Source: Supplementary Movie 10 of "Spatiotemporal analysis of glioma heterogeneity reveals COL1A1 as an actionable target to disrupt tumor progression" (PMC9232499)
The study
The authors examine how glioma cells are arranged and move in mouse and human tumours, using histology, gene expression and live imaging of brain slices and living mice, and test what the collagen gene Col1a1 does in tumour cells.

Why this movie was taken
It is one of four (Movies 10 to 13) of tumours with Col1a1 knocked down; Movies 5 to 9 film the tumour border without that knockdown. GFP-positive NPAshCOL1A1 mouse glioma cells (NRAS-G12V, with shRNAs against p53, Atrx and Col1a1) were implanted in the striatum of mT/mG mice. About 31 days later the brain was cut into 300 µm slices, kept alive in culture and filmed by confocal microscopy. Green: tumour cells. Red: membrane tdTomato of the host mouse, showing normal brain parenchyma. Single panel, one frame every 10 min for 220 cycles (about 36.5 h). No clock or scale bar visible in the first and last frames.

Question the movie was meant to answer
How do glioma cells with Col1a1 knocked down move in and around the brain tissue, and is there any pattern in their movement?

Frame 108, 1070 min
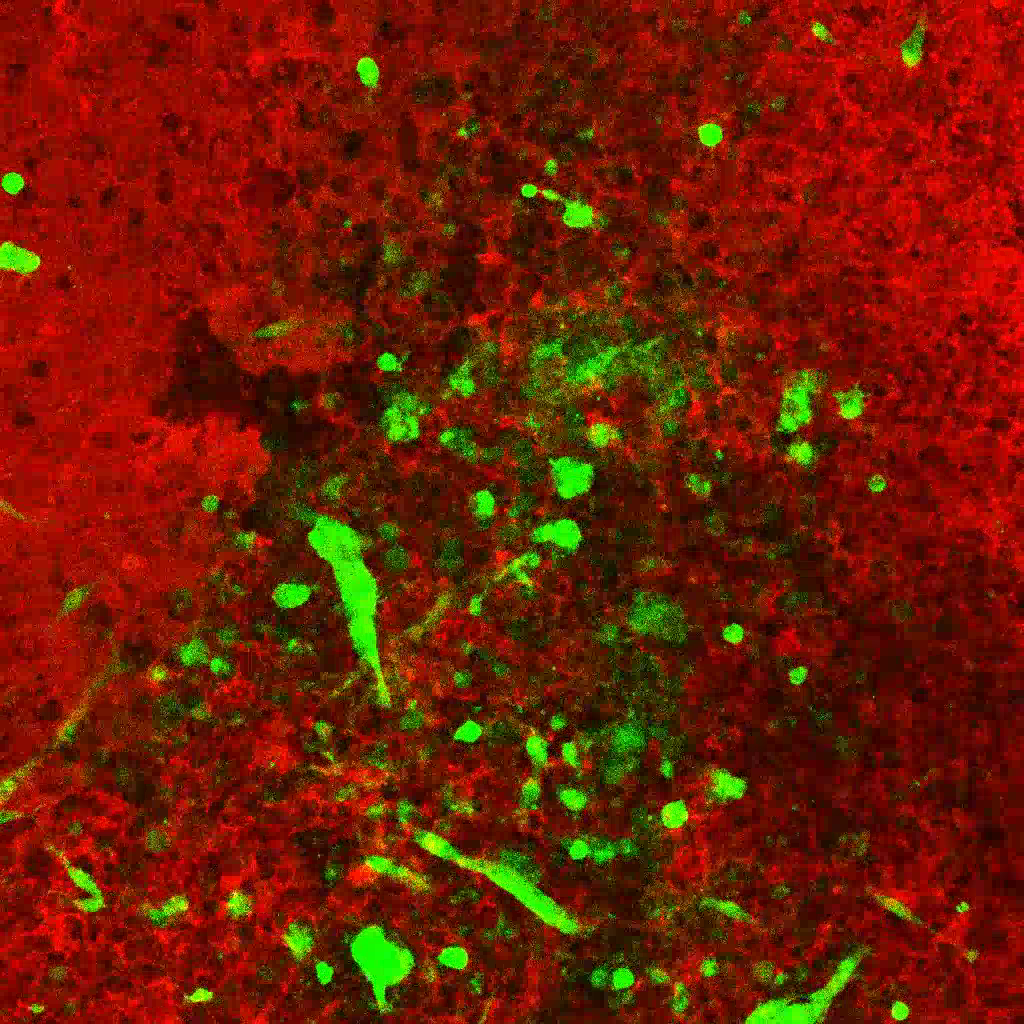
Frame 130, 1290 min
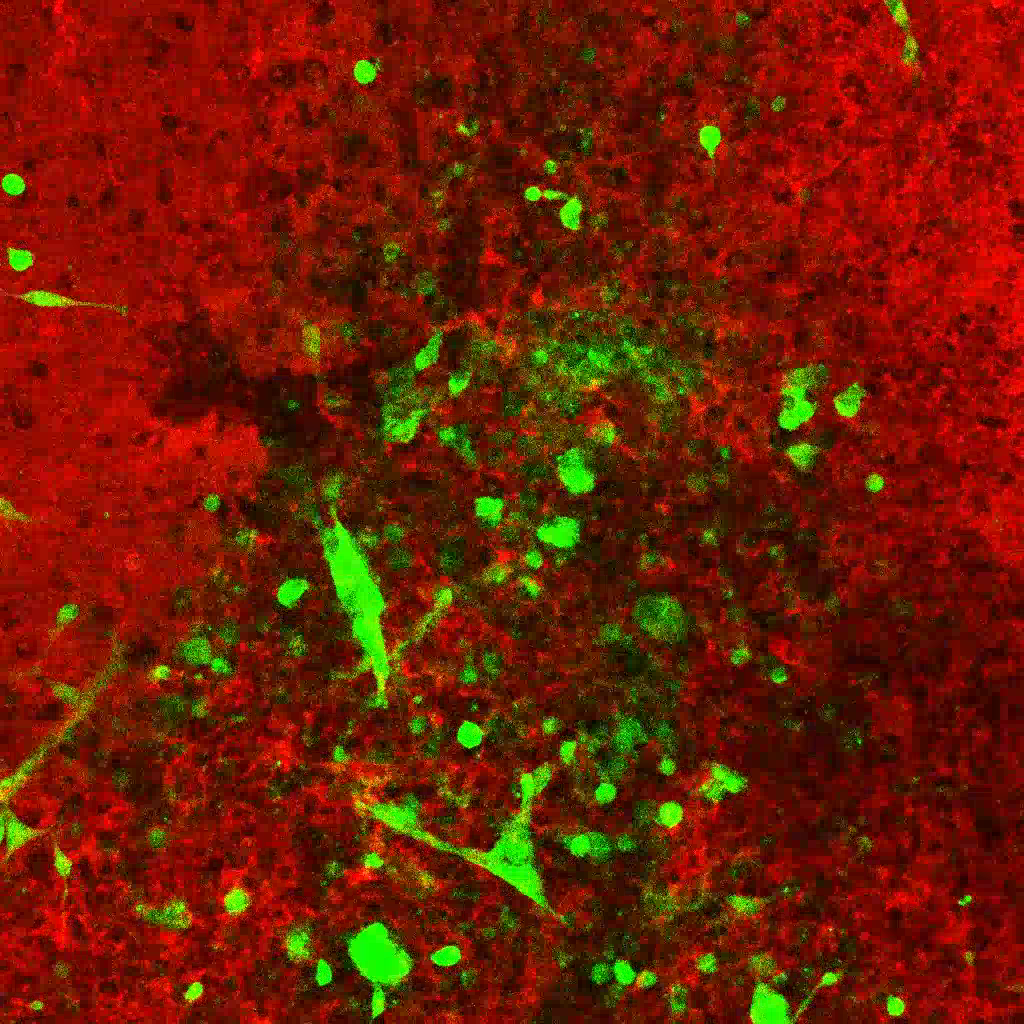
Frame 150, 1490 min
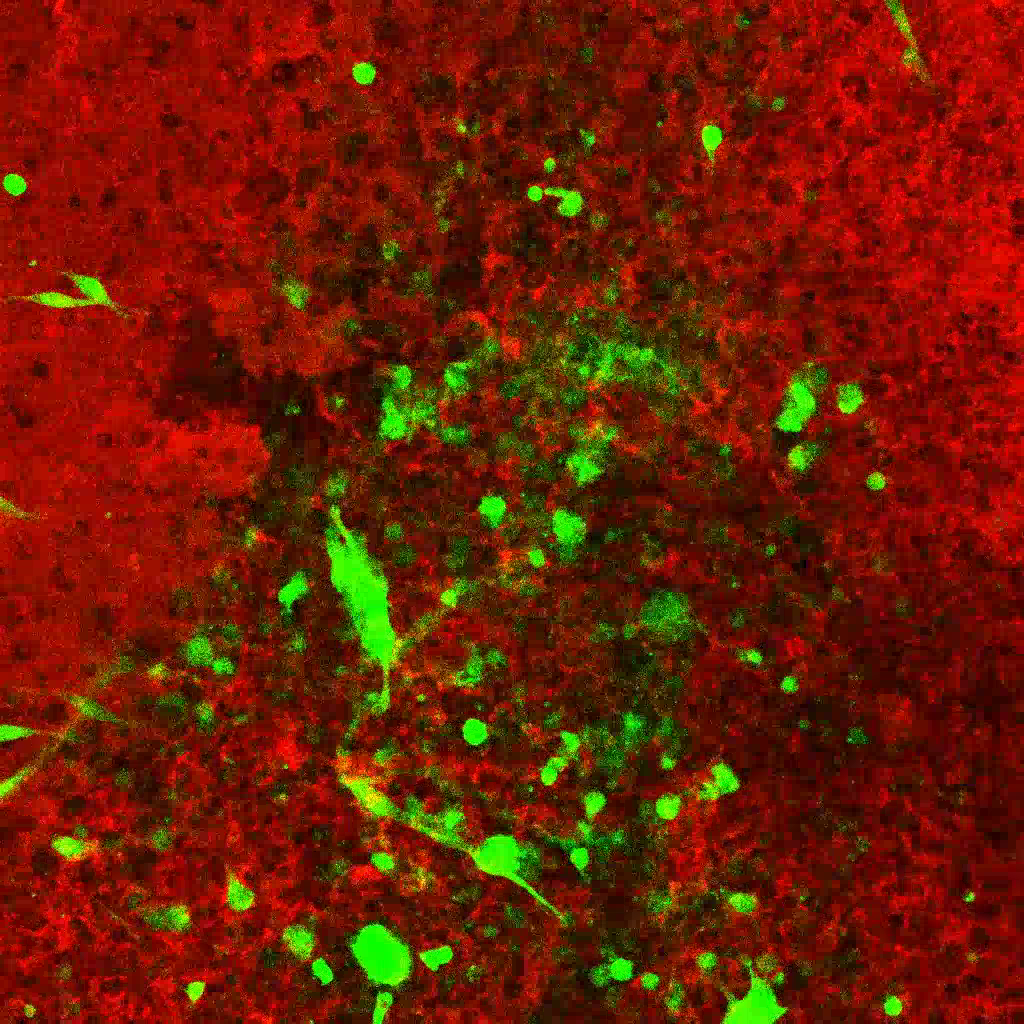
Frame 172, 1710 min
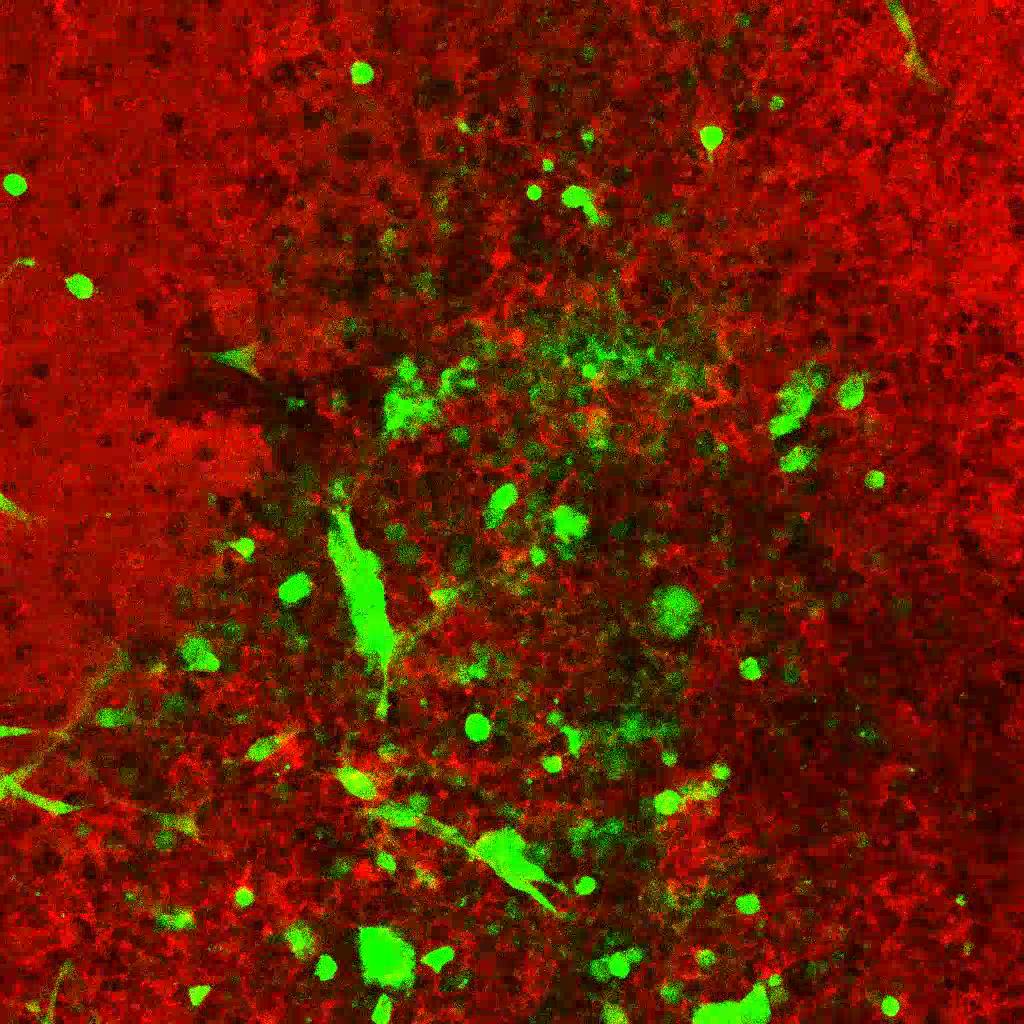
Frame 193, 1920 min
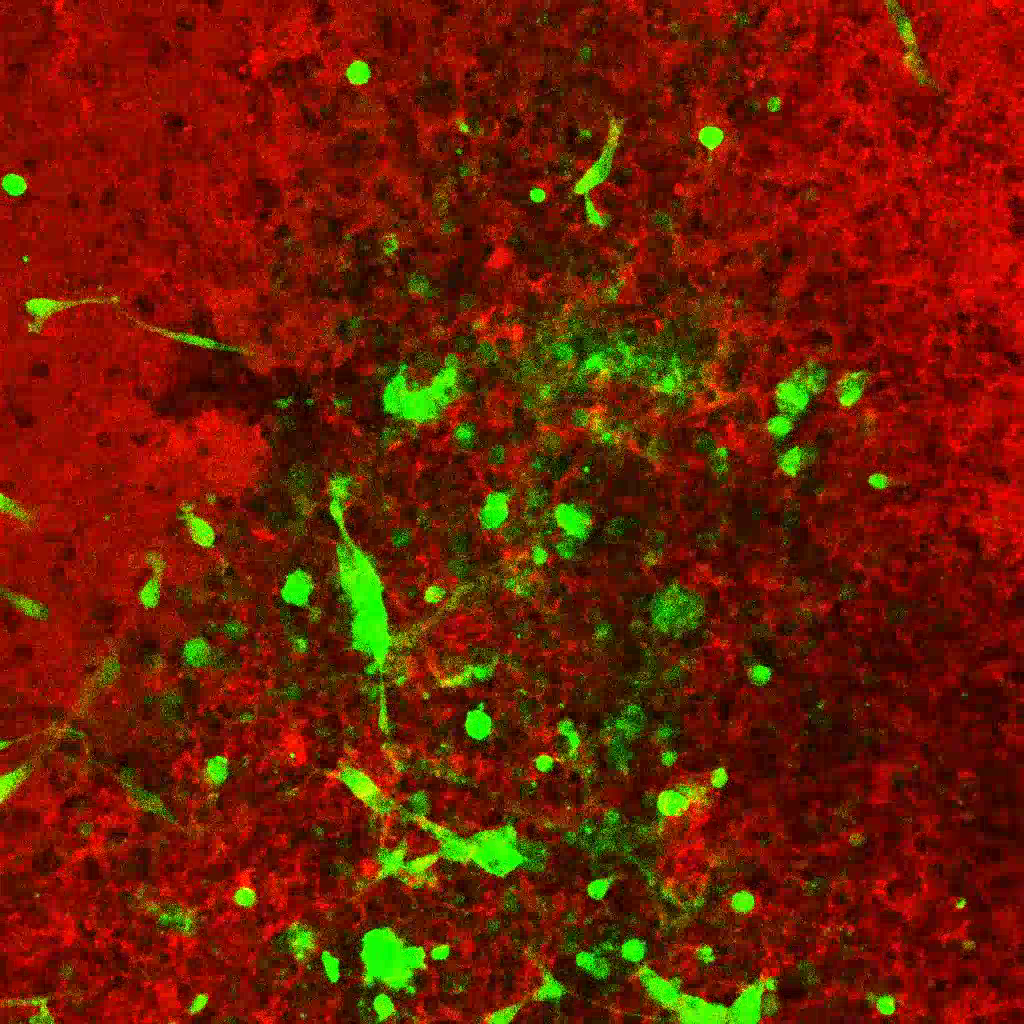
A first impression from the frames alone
The file's thick body stops where a thin strand crosses its path. Seen: a faint GFP strand, clear from about 1060 min, runs from a lobed cluster deeper in the tumour to the file's inner tip. It briefly continues past the tip on the other side. The body creeps inward until its broad end lies at this junction at about 1290 min. It then stalls there for about 15 h with only a thin process beyond, and by 2190 min its corner is drawn to a point at the strand. Inference: the crossing may be an anchor or a mechanical obstacle, such as another cell's process, a small vessel or a fibre bundle. Balanced pulling alone does not explain why the stall occurs there.

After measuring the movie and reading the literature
Glioma file settles beside a faint side strand
In one mouse brain slice, the thick part of one chain-like tumour structure kept its inner edge for about 22 hours close to where a faint second strand meets it, but the edge did not move together with the strand and tumour material had earlier lain beyond it, so the strand is not shown to hold or block the structure.

First, what is untested or came out against the idea. Cause cannot be tested here: there is one file, one crossing and one optical plane. The available test, whether the body's edge moves with the strand, gave no positive coupling (position -0.26, changes -0.56 after frame 84). There are 0 independent repeats in four movies opened.

In this slice a bright, curved glioma file straightens, shortens and thickens. A faint green strand reaches its inner end obliquely. The first reader proposed that the body creeps inward and is stopped or anchored there at about 1290 min.

The structures are real. Strand, body edge and the thin process beyond are visible in averaged frames and in Movie 13, a simultaneous overlapping tile of the same tissue.

The sequence differs from the account given. The strand is present from frame 15, not 1060 min. In frames 12-36 a broad green lump in line with the file lay beyond the strand's level. The thick edge drew back to y about 638, returned to about 650 from frame 84 and 662 in frames 126-189, and was at 643 after frame 204. Meanwhile the strand's row hardly moved and the inner process kept extending. The outer end moved inward by about 60 px. The "stall" is a shortening body with a fairly steady inner edge.

One measurement does favour a link: the edge is within 15 px of the junction level in all sampled frames after 84, but in 28% before. The corner also points along the strand. An anchor therefore remains possible. An obstacle is unlikely, given the earlier lump and the apparent passage of cells through one junction in Movie 12. Settling itself is common: 12 of 35 larger objects keep most of their place over ten hours.

Depth is open. The strand is about a third dimmer in Movie 13 than other equally faint structures, which suggests a different plane or edge shading.

My reading, inferred, is a side branch of the tumour's own thin-process network. It has beads along it, no matching red line, and a faint line joins the file tip to the next elongated structure around frames 145-160. Filament-linked glioma networks are already described in PMC5602046; only this single time course is new.

The paper does not report the event in what I read, including Figs S30-S33 and searched parts of the review file. It shows this field as Movie #11, a swarm at 3.48 µm/h. A z-stack, a vessel or matrix stain and cutting the strand would settle it.

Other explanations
1. DIFFERENT DEPTH, chance overlap in one optical plane (about 22%). For: strand brightness in Movie 13 relative to Movie 10 is 0.63-0.67 in frames 105-165, against 0.94-1.00 for other equally faint structures; in frames 195-210 it is 0.50 and 0.39, against 0.78 and 0.63. Against: the relative deficit stays near two thirds throughout, so it does not grow as the tile corner dims, and the strand lies near the tile's upper edge, where shading could cause it. Not decisive.
2. ADHESIVE ANCHOR at the crossing (about 15%). For: outer end moves in about 60 px while the inner edge is steadier; edge confined after frame 84; corner drawn toward the strand. Against: no positive coupling of edge and strand (-0.26; changes -0.56), and about 15 µm late withdrawal. 1 event.
3. MECHANICAL OBSTACLE (about 5%). For: thick part stops, thin process goes on. Against: lump beyond the strand in frames 12-36, though it may be a separate cell or at another depth; cells appear to pass 1 junction in Movie 12.
4. SMALL VESSEL OR FIBRE BUNDLE forming the strand's path (about 8%). Against: no tdTomato line, whereas vessel-like red lines are plain in Movies 5 and 11. Unlabelled matrix not excluded.
5. GENERAL LOSS OF MOTILITY. Turnover per 2 h falls only from about 0.54 to 0.45; at most a contribution.

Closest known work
Nearest: PMC5602046 (opened, selected passages). Glioma cells form collective strands and multicellular networks joined by long filaments in astrocyte scaffolds, mouse brain and patient tissue. Same: filament-linked tumour structures. Left as new: only a single time course of one file's edge resting near one such crossing, with cause unknown.
PMC6818150 (opened, selected passages): U251 cells in mouse brain slices associate with vessels without a change in migration. Differs: single cells, no junction event.
PMC7881116 (opened, selected passages): tumour microtube networks and static perivascular glioma cells in living mice. Differs: no crossing-specific stall in the passages read.
PMC6503361 (opened, selected passages): glioma stem cells follow axon bundles in striatal slices and stop briefly at division. Differs: the stop is tied to division.
Recalled only: Farin 2006 on glioma cells at vessel branch points; not found by search, so not tested.

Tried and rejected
- Automatic line fit to the strand: captured by small cells; replaced by fixed-column positions. The strand column at x 410 jumps to about 672 late in the movie, probably onto separate blobs, so it was not used.
- Single-threshold tip: jumps when the thin process breaks; replaced by several thresholds and widths.
- First Movie 13 registration hit its search limit; its correlations are discarded in favour of a check. The Movie 13 strand columns in a check rest on that wrong offset; the brightness comparison was redone in a check.
- Late dimming of the strand in Movie 13 as proof of different depth: the strand's deficit relative to other faint structures is about constant, so dimming adds nothing.
- Coupling of body edge and strand: tested, not positive.
- Obstacle: not supported.

